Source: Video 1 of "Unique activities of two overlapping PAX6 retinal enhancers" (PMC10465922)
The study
PAX6 is a master regulator of eye development, controlled by many enhancers. The authors put two human PAX6 enhancers, NRE and HS5, both previously known to be active in the developing retina, into one reporter cassette in the zebrafish genome, separated by an insulator, and compare them by live imaging and single-cell RNA sequencing.

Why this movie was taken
To follow both reporters in one living NRE-eGFP/HS5-mCherry F1 embryo. Green (eGFP) reports NRE activity; magenta (mCherry) reports HS5 activity. Four panels, not labelled; judging by colour, left to right: mCherry, eGFP, the two merged, and the merge over transmitted light. The third panel looks blank in the last frame. Spinning-disk confocal, 10x objective, maximum projections of z-stacks, one per hour, from 24 to 70 hours post-fertilisation (hpf, printed clock). The embryo is anaesthetised, treated with PTU to block pigment, and held in agarose by the tail only, so the head and body are free to develop. Scale bar 100 µm.

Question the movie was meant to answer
Where and when is each reporter seen as the embryo develops, and how do the two compare?

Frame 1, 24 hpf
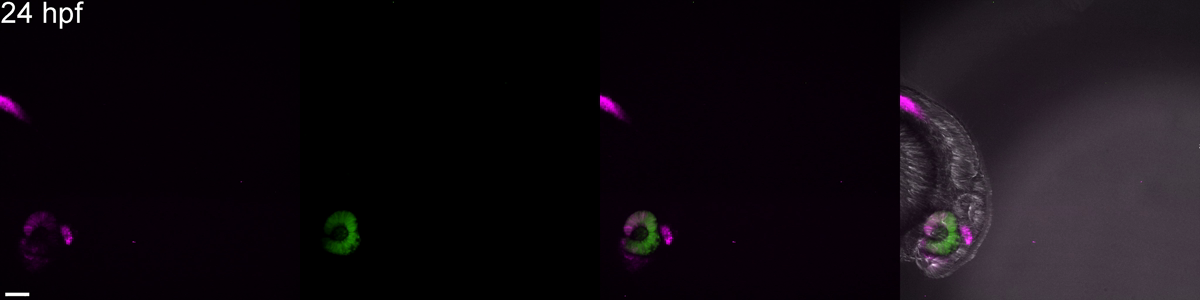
The optic cup, a layer of dividing retinal progenitors wrapped around the lens, already carries both reporters at 24 hpf. Progenitors need Pax6 to stay multipotent; in zebrafish generally, neurogenesis starts beside the optic stalk in the ventronasal retina at about 25 hpf, then spreads across the retina (PMC8651297). Most neurons are born by about 60-72 hpf, while a rim of stem cells, the ciliary marginal zone, persists. The movie spans this period and asks which cells each enhancer serves. Both reporters share one insulated cassette, so differences between them should mostly reflect the enhancers rather than insertion site.

NRE-eGFP is confined to the eye here: it fills much of the cup, strongest on the side facing the brain's dorsal surface, and spares the lens. HS5-mCherry is weaker in the retina and biased toward the side facing the yolk and hindbrain, where the two overlap. So the progenitors are probably already regionally distinct in their transcription factors. HS5 also works outside the eye: at the snout, in a compact patch of brain beside the eye, and in a bright band farther back. In mice, HS5 drives expression in the optic cup, the caudal diencephalon, the spinal cord from the caudal hindbrain back and, later, the olfactory epithelium (PMC3248410), so these are probably the same domains. Because fluorescent proteins mature slowly and persist, each signal reports recent as well as current enhancer activity.

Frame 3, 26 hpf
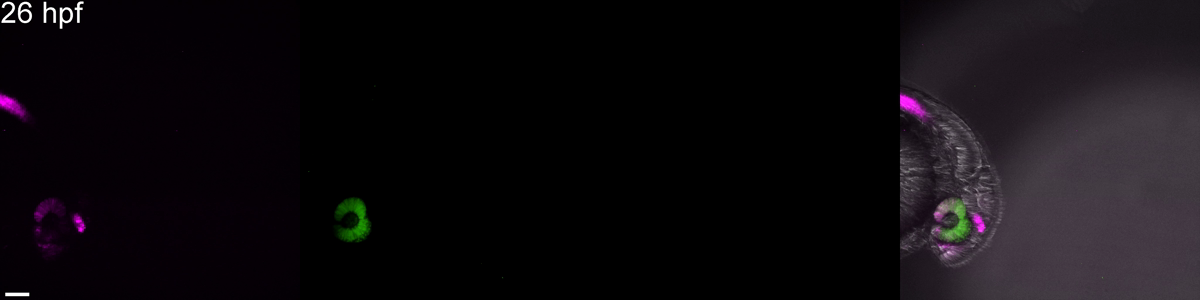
The retina builds up NRE-eGFP over these two hours while the head rises off the yolk. eGFP in the optic cup grows about 20% brighter around the unlabelled lens and keeps its pattern, so progenitors across the cup are probably still driving NRE. HS5-mCherry keeps its weaker retinal domain at about the same brightness, while its patch in the neighbouring brain brightens by a similar fraction. A common change in illumination would have lifted all three, so production probably outpaces dilution where signal rises, although depth may contribute. Eye and brain patch move together by roughly 70-75 µm away from the yolk while the hindbrain or spinal band barely shifts, so the same tissue is being carried along rather than new cells switching on. This fits the straightening of the head on the trunk known from this stage, although some drift of the free head is possible.

The HS5 retinal domain is probably temporal-ventral retina, on the temporal lip of the cup's gap, with a small bright spot on the opposite lip. HS5 also labels tissue at the snout, perhaps forebrain or olfactory placode. Its stability suggests regional identity set before 24 hpf, though long-lived reporter proteins would mask a recent shutdown. The blank merged panel is a display fault: both reporters persist in the other panels.

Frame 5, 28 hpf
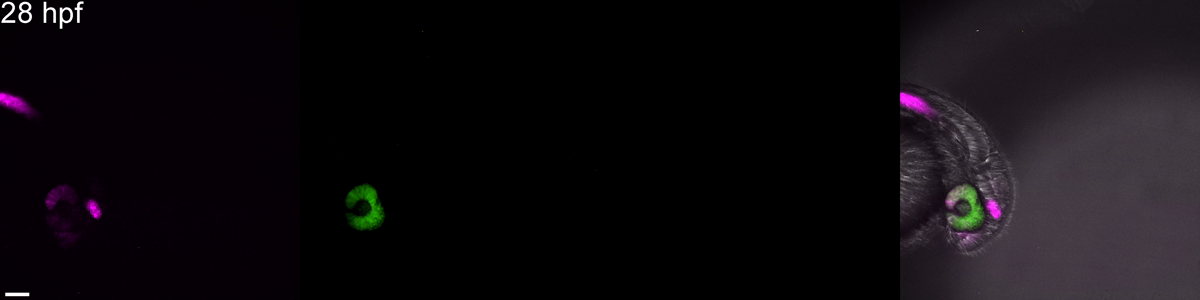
The retina keeps NRE active while the head goes on lifting from the yolk: eye and neighbouring HS5-positive brain patch travel together by roughly another 75-90 µm, and the band farther back shifts much less. NRE-eGFP still fills the cup and brightens by a further 8%, so progenitors across most of the retina are probably still using NRE. No central subset stands out in either reporter, so nothing yet marks the first ganglion cells expected about now.

The cup's gap toward the yolk is probably the choroid fissure, the ventral cleft through which vessels enter. HS5-mCherry lay on both lips, more on the temporal one; the spot on the nasal lip loses about two thirds of its brightness, mostly between 27 and 28 hpf, and the snout dims by about 40%, while the temporal lip and brain patch stay bright. Such a selective loss argues against general bleaching. It is also too fast for a stable mCherry to be diluted by division, so the turning head has probably carried these cells deeper or out of line, with any fall in HS5 activity hidden beneath that.

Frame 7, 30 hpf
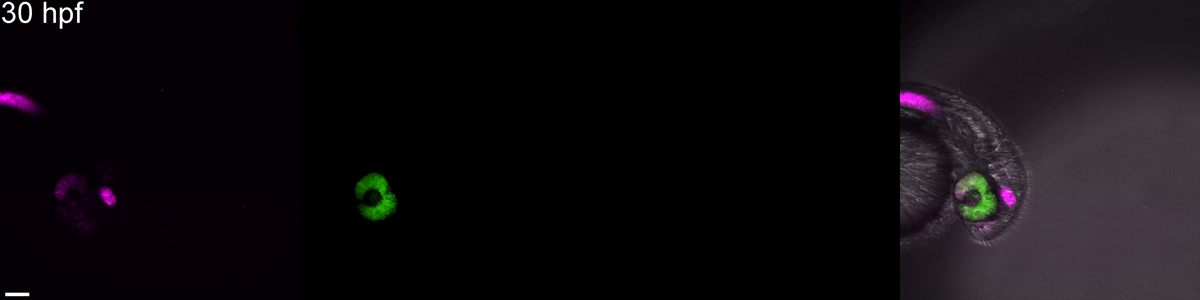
The retina is still a neuroepithelium of progenitors using NRE: eGFP remains throughout the cup and rises another 7-8%, and its radial streaks from the lens-facing to the outer surface fit elongated progenitors spanning the tissue. The labelled cup widens slightly, as it has each hour so far, which fits growth more than turning, with the fissure still open.

HS5-mCherry now also dims on the temporal lip, by about 10-15%, so its retinal domain is fading rather than shifting. The brain patch keeps its peak brightness and the posterior band dims only slightly. Declining HS5 activity with dilution by division is plausible at this slower rate; changing depth could contribute.

The head keeps lifting: the eye moves about 65 µm and the brain patch about 80 µm, so eye and brain no longer move quite as one, perhaps through head rotation or brain growth. Neither reporter singles out the ventronasal patch beside the fissure where zebrafish neurogenesis begins, but tissue behind the lens is poorly seen.

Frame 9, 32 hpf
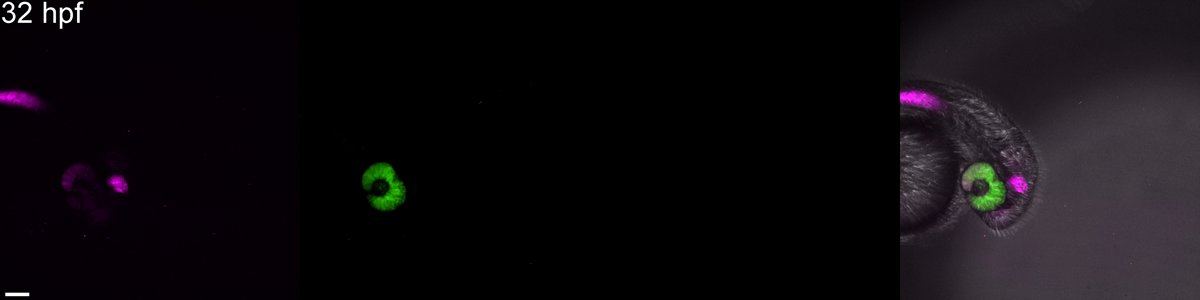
The retina remains a progenitor epithelium with NRE-eGFP almost throughout; it grows by about 7% in projected area and 4% in length over two hours, and its eGFP brightens again by about 8%. The head keeps lifting: the eye moves about 55 µm and the brain patch about 70 µm, more of it in the first hour than the second, so straightening may be slowing.

NRE-eGFP now looks uneven between neighbouring cells: the nasal-dorsal retina is bright and grainy, the temporal lip smoother and dimmer. The grains are probably elongated progenitors seen partly end-on, though unequal NRE activity between cells is possible. No clear ventronasal cluster near the fissure marks the first ganglion cells. The fissure stays open at this stage; in zebrafish closure begins at about 30 hpf and is complete by 56 hpf (PMC5826230).

HS5-mCherry persists as a weak temporal arc, fading by about another tenth, close to its earlier pace. The posterior band begins to dim by a similar fraction while the brain patch remains strong. This slow loss suits a stable reporter outlasting reduced enhancer activity, but continued weak HS5 activity is equally compatible. Faint eGFP over the lens probably comes from retina behind it in the projection, rather than lens cells.

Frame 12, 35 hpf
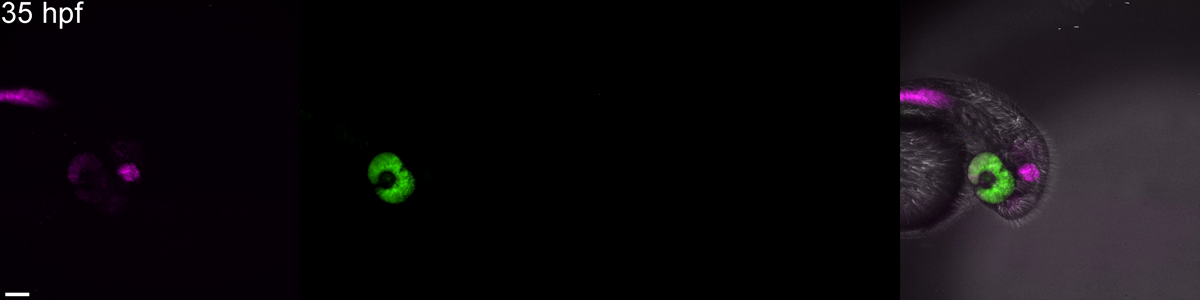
The retinal progenitor epithelium grows while keeping NRE active: the eGFP-positive cup lengthens by about 5%, brightens by about 10%, and still shows radial streaks. No ventronasal group of cells stands out, and the choroid fissure stays open. An indentation in the dorsal rim, roughly opposite the fissure, becomes a little clearer where grainy nasal retina meets smoother temporal retina. Its place recalls the superior ocular sulcus, but that groove fades after 26 hpf and is no longer visible at 28 hpf in normal zebrafish (PMC5862500). Overlying tissue, uneven labelling or a local fold is therefore more likely than a persisting sulcus.

Head straightening is slowing: the brain patch moves about 30, 23, then 13 µm in successive hours, and the eye a little less. HS5-mCherry persists as a weak, mainly temporal retinal arc but keeps fading, by about a fifth over these three hours; the brain patch's peak and the posterior band dim by about an eighth. HS5 output is probably low or falling in all three, although bleaching of mCherry could contribute.

Very faint eGFP emerges between eye and hindbrain and over the HS5 brain patch. The latter may be spectral bleed-through; the former could be autofluorescence or weak NRE activity.

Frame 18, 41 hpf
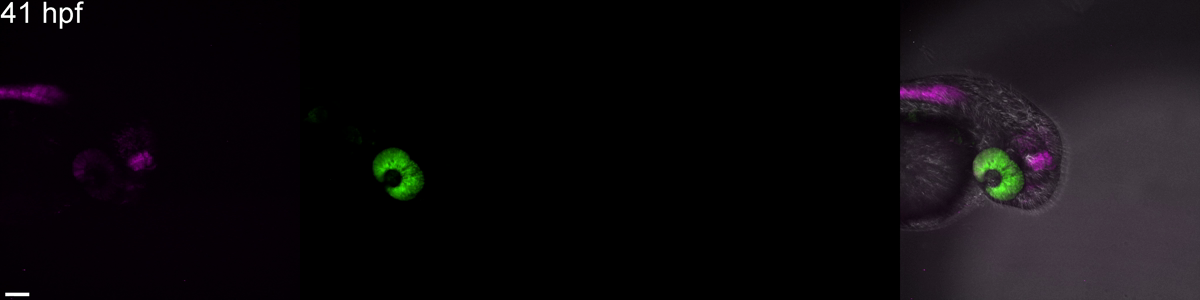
The retina grows more slowly as NRE-eGFP continues to mark almost its whole neuroepithelium: the cup lengthens by about 6%, its dorsal indentation becomes shallower, and the choroid fissure seems to narrow. The steady rise in eGFP ends here, with a peak at about 37-38 hpf. The dim temporal lip still strengthens while dorsal and nasal-dorsal retina fade, so NRE output is probably becoming redistributed. From about 37 hpf small dark gaps also appear dorsally, beyond the earlier radial streaks. Ganglion cell birth should be well underway in zebrafish, so the gaps could be differentiating cells that use NRE less, but new neurons may also retain NRE activity or inherited eGFP, and this projection cannot separate the layers.

HS5-mCherry stays a faint temporal retinal arc, about a quarter to a third weaker. In the brain, its compact patch becomes broader and streakier and its peak falls by nearly 40%, while a fainter domain dorsal to it, perhaps midbrain roof, grows clearer; their summed signal changes little. The posterior band dims by about a third. Cell rearrangement, wider HS5 activity or a changing view could explain the brain pattern. From about 38 hpf the second eye's lens shows in transmitted light beyond the brain, and its offset from the near eye widens steadily, so the head has begun to turn.

The brain patch moves about 70 µm and the eye about 40 µm over six hours. Faint eGFP over the yolk enters view at about 36 hpf and then holds steady; weak NRE activity or autofluorescence remain possible.

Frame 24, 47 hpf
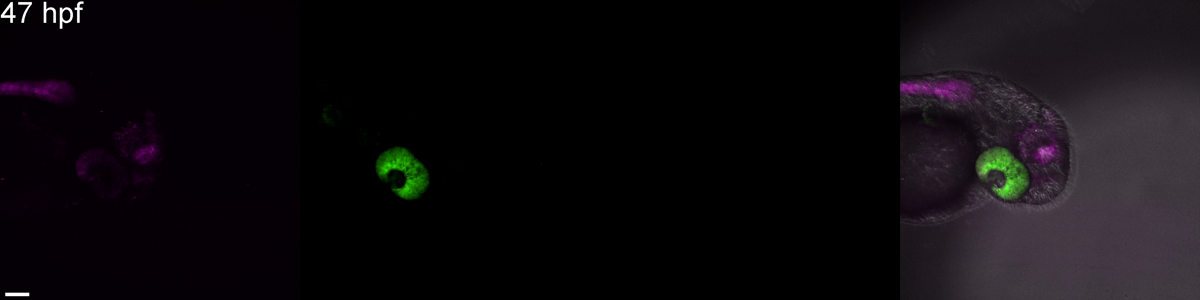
The retina is probably shifting from making progenitors toward differentiating neurons, yet NRE-eGFP still marks most of it, about 8% dimmer, and the eye scarcely grows over these six hours. Small dark gaps persist among eGFP-positive cells and become more distinct, mainly nasal-dorsal to the lens. They could be cells with less NRE activity or overlying unlabelled tissue; they do not form a layer. The choroid fissure is still detectable, and HS5-mCherry remains a faint, mainly temporal retinal arc.

HS5 changes more in the brain: its compact patch gradually softens and its peak dims by about a quarter, as does the posterior band, while the weaker dorsal domain resolves into an arc around a darker core. The summed HS5 signal of the brain stays almost constant, so it is being spread rather than simply lost. Dispersing cells that inherited mCherry could explain this, as could new HS5 activity balancing loss in the patch. The view contributes too: the head keeps turning, the second eye's lens shifting from about 140 to 185 µm away from the near eye in projection. The near eye itself moves only about 20 µm and the HS5 brain pattern about 40 µm.

Faint eGFP over the yolk sharpens into a curved edge, perhaps the pectoral fin bud, though autofluorescence remains possible.

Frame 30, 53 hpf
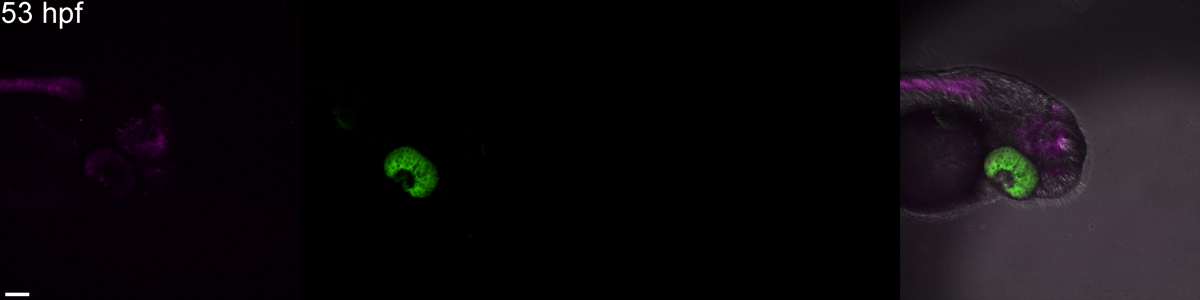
The retina is probably well into neuronal differentiation, and NRE activity may be becoming more selective: eGFP still marks most of the cup, but it gradually dims by about 14% and small dark gaps spread from the nasal-dorsal retina across much of the rest, while the eye does not visibly grow. Known Pax6 behaviour, kept in ganglion and amacrine cells but lost from photoreceptors, could produce such a mosaic. No layer or bright rim resolves, though; bleaching could explain the overall dimming, and overlying iridophores, which PTU spares, some of the gaps.

HS5-mCherry remains weak in the retina. In the brain, its compact patch disperses, leaving a small focus, a speckled arc and a clearer dorsal spot, while their summed signal stays almost constant. Migrating cells carrying inherited mCherry or new HS5 activity both remain possible.

The HS5 brain pattern as a whole advances about 50 µm and the eye about 40 µm; its bright focus moves farther, about 70 µm, as the pattern reshapes. The second eye's lens outpaces both, its projected distance from the near eye growing from about 185 to 240 µm, so rotation of the head explains much of the difference. Faint segmented eGFP is also visible along the trunk muscle, from weak NRE activity or autofluorescence.

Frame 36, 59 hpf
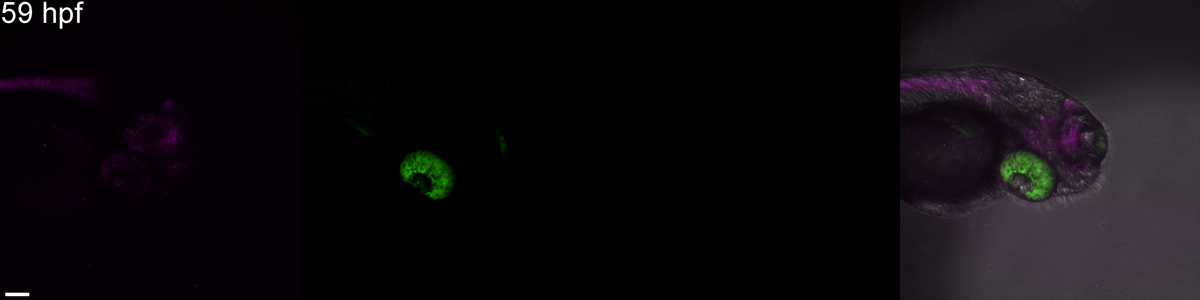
The head keeps rolling as it moves forward, bringing the second eye's rim into view. A faint NRE-eGFP crescent appears at the far edge of the brain from about 53-54 hpf and strengthens gradually to 59 hpf. It keeps a nearly constant distance, about 75 µm, from the second eye's lens, which shows as a bright focus in transmitted light beyond the brain, so the crescent is most probably that eye's retinal margin. New NRE activity in the forebrain or pineal region is now unlikely. The near eye advances about 70 µm and the HS5-positive brain about 60 µm, so the brain no longer outpaces the eye.

In the near retina, eGFP dims by a further 12% and the dark gaps remain, while signal around the lens looks relatively stronger than in parts of the outer cup. NRE activity retained in inner neurons or the ciliary margin could produce this, but the changing view could too, and no layer resolves.

HS5-mCherry fades in the retina by about a quarter. In the brain its bright focus dims a little, but the summed signal holds, in the same speckled arc and dorsal spot. Retinal mCherry decaying, bleaching or turning away would fit the former. The faint eGFP streaks near the presumed pectoral fin persist.

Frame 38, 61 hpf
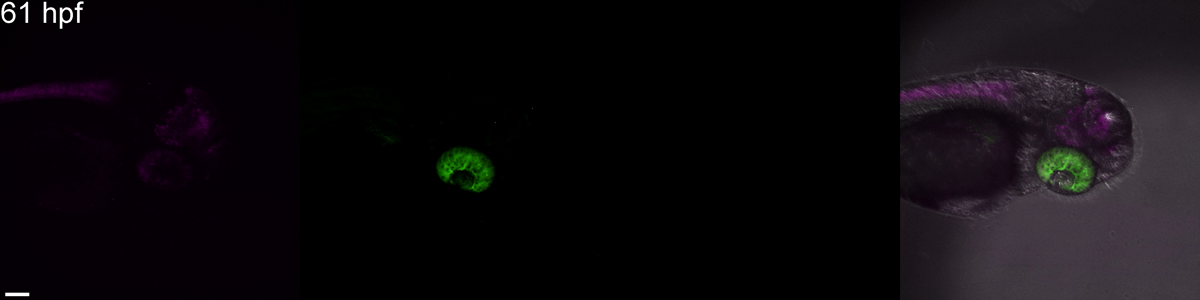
The head and trunk shift forward in a step, and the head turns as it goes, which is too sudden to be growth. The near eye advances about 40 µm in the first hour but about 130 µm in the second, the HS5-positive brain about 30 then 110 µm, and the posterior band also jumps. A twitch, or the body slipping in its agarose hold, probably adds to slow straightening.

The NRE-eGFP crescent beyond the brain persists at 60 hpf, then all but vanishes by 61 hpf. Stable eGFP could not disappear that fast, so its source must have turned out of view or focus. The second eye's lens, seen in transmitted light, begins to swing back behind the brain in the same hour, reversing its earlier drift, which fits the crescent being that eye's rim.

The near retina turns too, its lens opening now facing more ventrally, but its eGFP mosaic is retained. A thin bright edge beside the lens survives the turn, slightly favouring real enrichment there, perhaps in the ciliary margin. HS5-mCherry stays faint, tracing much of the cup rather than only the temporal arc; bleed-through could contribute.

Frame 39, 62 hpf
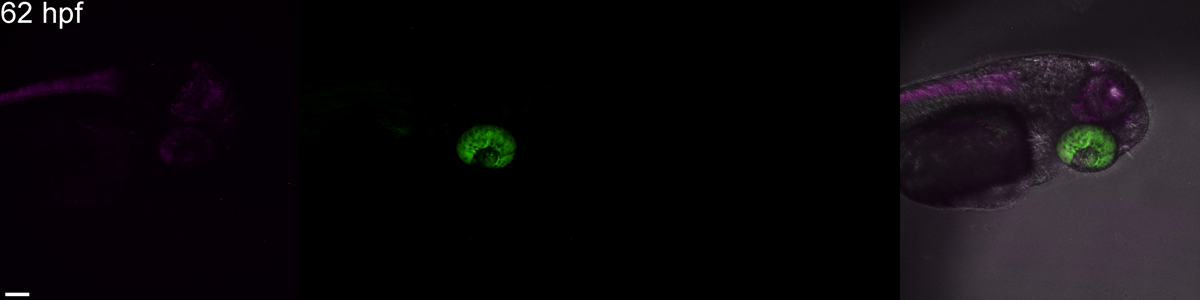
The body swings again about its tail hold, so this hour mainly shows posture changing rather than enhancer use. The near eye and the HS5-positive brain each move roughly 130 µm forward and dorsally, the streaks near the presumed pectoral fin about 65 µm, and the posterior band least. Displacement growing toward the free head suggests bending or a slipping hold, as does the band's new tilt. Slow head straightening cannot account for so large a step.

The retina keeps its size and NRE-eGFP mosaic through the move. The bright edge beside the lens persists, and small dark gaps are now clearer in the retina around its dorsal and temporal sides, favouring real cell-to-cell differences over a chance viewing angle. Lens-adjacent cells may be retaining more NRE activity, but no layer resolves. eGFP specks over the lens are probably retina behind it, newly visible. HS5-mCherry stays faint in retina and brain, with no new domain. The far-eye crescent does not return, and that eye's lens moves closer to the near eye in projection, so the head is turning back toward a side view.

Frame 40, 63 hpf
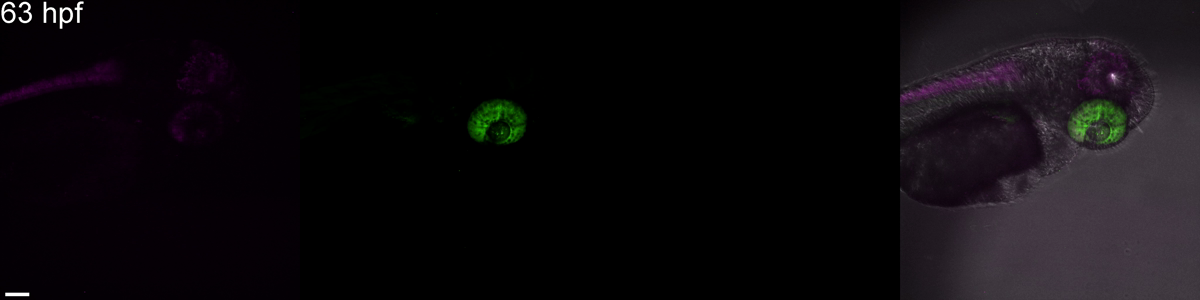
The embryo keeps swinging about its tail hold, with no sign that the retina changes its use of NRE over this hour. The near eye moves about 115 µm, mostly dorsally, the HS5-positive brain about 105-115 µm, the streaks near the presumed pectoral fin about 55 µm, and the posterior band less. The same increase toward the free head again points to bending or a slipping hold.

The eye also turns: its short axis widens from about 185 to 196 µm as it faces the viewer more squarely, the lens looks rounder, and NRE-eGFP retina now encloses more of its ventral side. The remaining gap, possibly the choroid fissure, narrows with this new view, which is too abrupt to read as fusion. Small dark gaps and the bright lens-side edge persist, supporting stable cell-to-cell differences, perhaps with NRE activity retained at the ciliary margin. The specks over the lens shift within its outline, as retina behind it should.

HS5-mCherry remains faint around the retina and in the brain. The bright spot within the brain in the overlay has no mCherry counterpart; it is probably the second eye's lens focusing the transmitted light, and it closes on the near eye by about 60 µm, as expected while the head rolls back toward side view.

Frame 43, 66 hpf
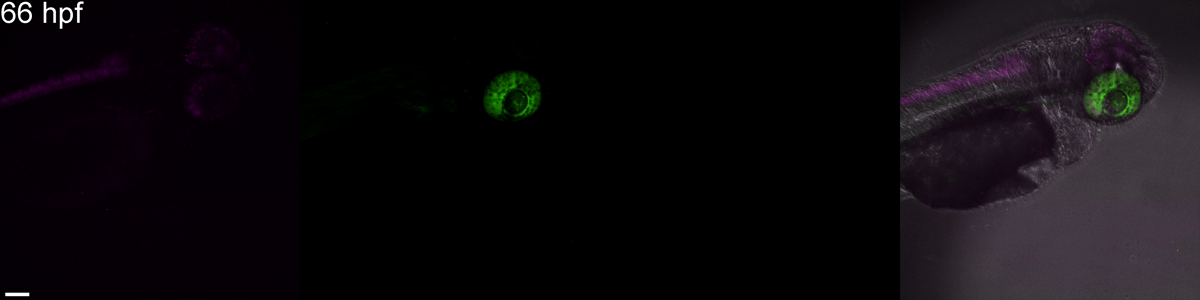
The head's swing is settling while it rolls so that the near eye faces the viewer more squarely; neither reporter shows a new domain. The eye moves about 70, 38, then 28 µm in successive hours and the HS5-positive brain about 65, 27 and 22 µm, while the posterior band shifts least, so the slipping or bending is relaxing. The eye closes on the brain as its lens becomes more central, and the second eye's lens draws in line behind it, which fits a return to side view and explains why the far-eye crescent stays hidden. The HS5 brain domain keeps its speckled arc in this restored view and does not regain the compact patch, so its earlier dispersal was not only an effect of rotation.

This view shows NRE-eGFP retina around nearly the whole lens, with a bright line along its nasal and ventral margin. Its persistence as the eye turns supports NRE activity in the ciliary marginal zone, though looking along the folded cup lip would also brighten it. The nasal and ventral retina forms a mesh around small dark gaps; the temporal-ventral sector stays smoother. HS5-mCherry remains faint and still strongest temporally, so its original regional bias probably persists.

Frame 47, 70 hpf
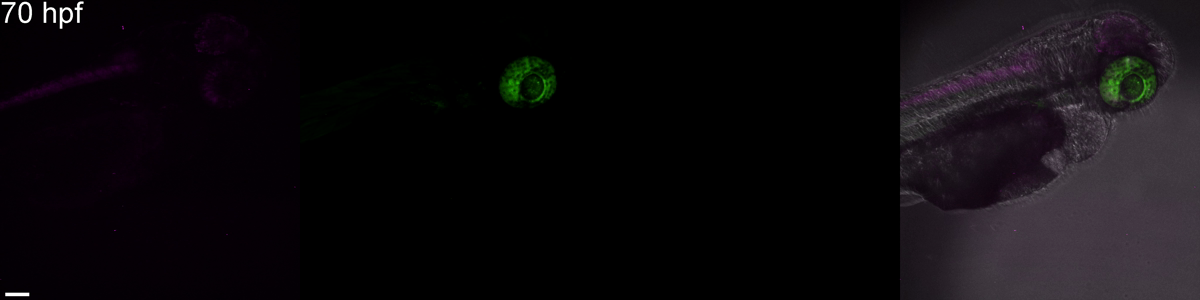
The retina ends the movie with NRE still active, or its eGFP still persisting, across most of the eye, but not evenly: over these four hours nasal-dorsal retina loses about 30% of its eGFP and dorsal-temporal retina about 20%, while the nasal and temporal-ventral sectors barely change. Uniform bleaching cannot produce this, so NRE activity may be falling regionally, although a slight further turn or overlying tissue could contribute. The eye has not visibly grown. The swing has given way to slow movement: the eye advances forward and dorsally by about 20-25 µm each hour, the HS5-positive brain about 65 µm in total, and the front of the posterior band nearly as much. Straightening, growth or residual slipping could each contribute.

The bright eGFP line along the nasal and ventral lens margin now also traces its dorsal side, forming an almost complete ring. This suits NRE activity in the ciliary marginal zone, but the folded cup lip seen edge-on remains possible. The dark-gap mosaic persists, and a nasal cleft sharpens gradually, perhaps between cells or beneath overlying tissue.

HS5-mCherry weakens further but keeps its temporal retinal crescent, speckled brain domain and posterior band. Overall, visible NRE activity is strong and retina-wide, whereas HS5 is weaker and regional in the retina and more prominent in the central nervous system; this projection cannot assign either to retinal cell types.

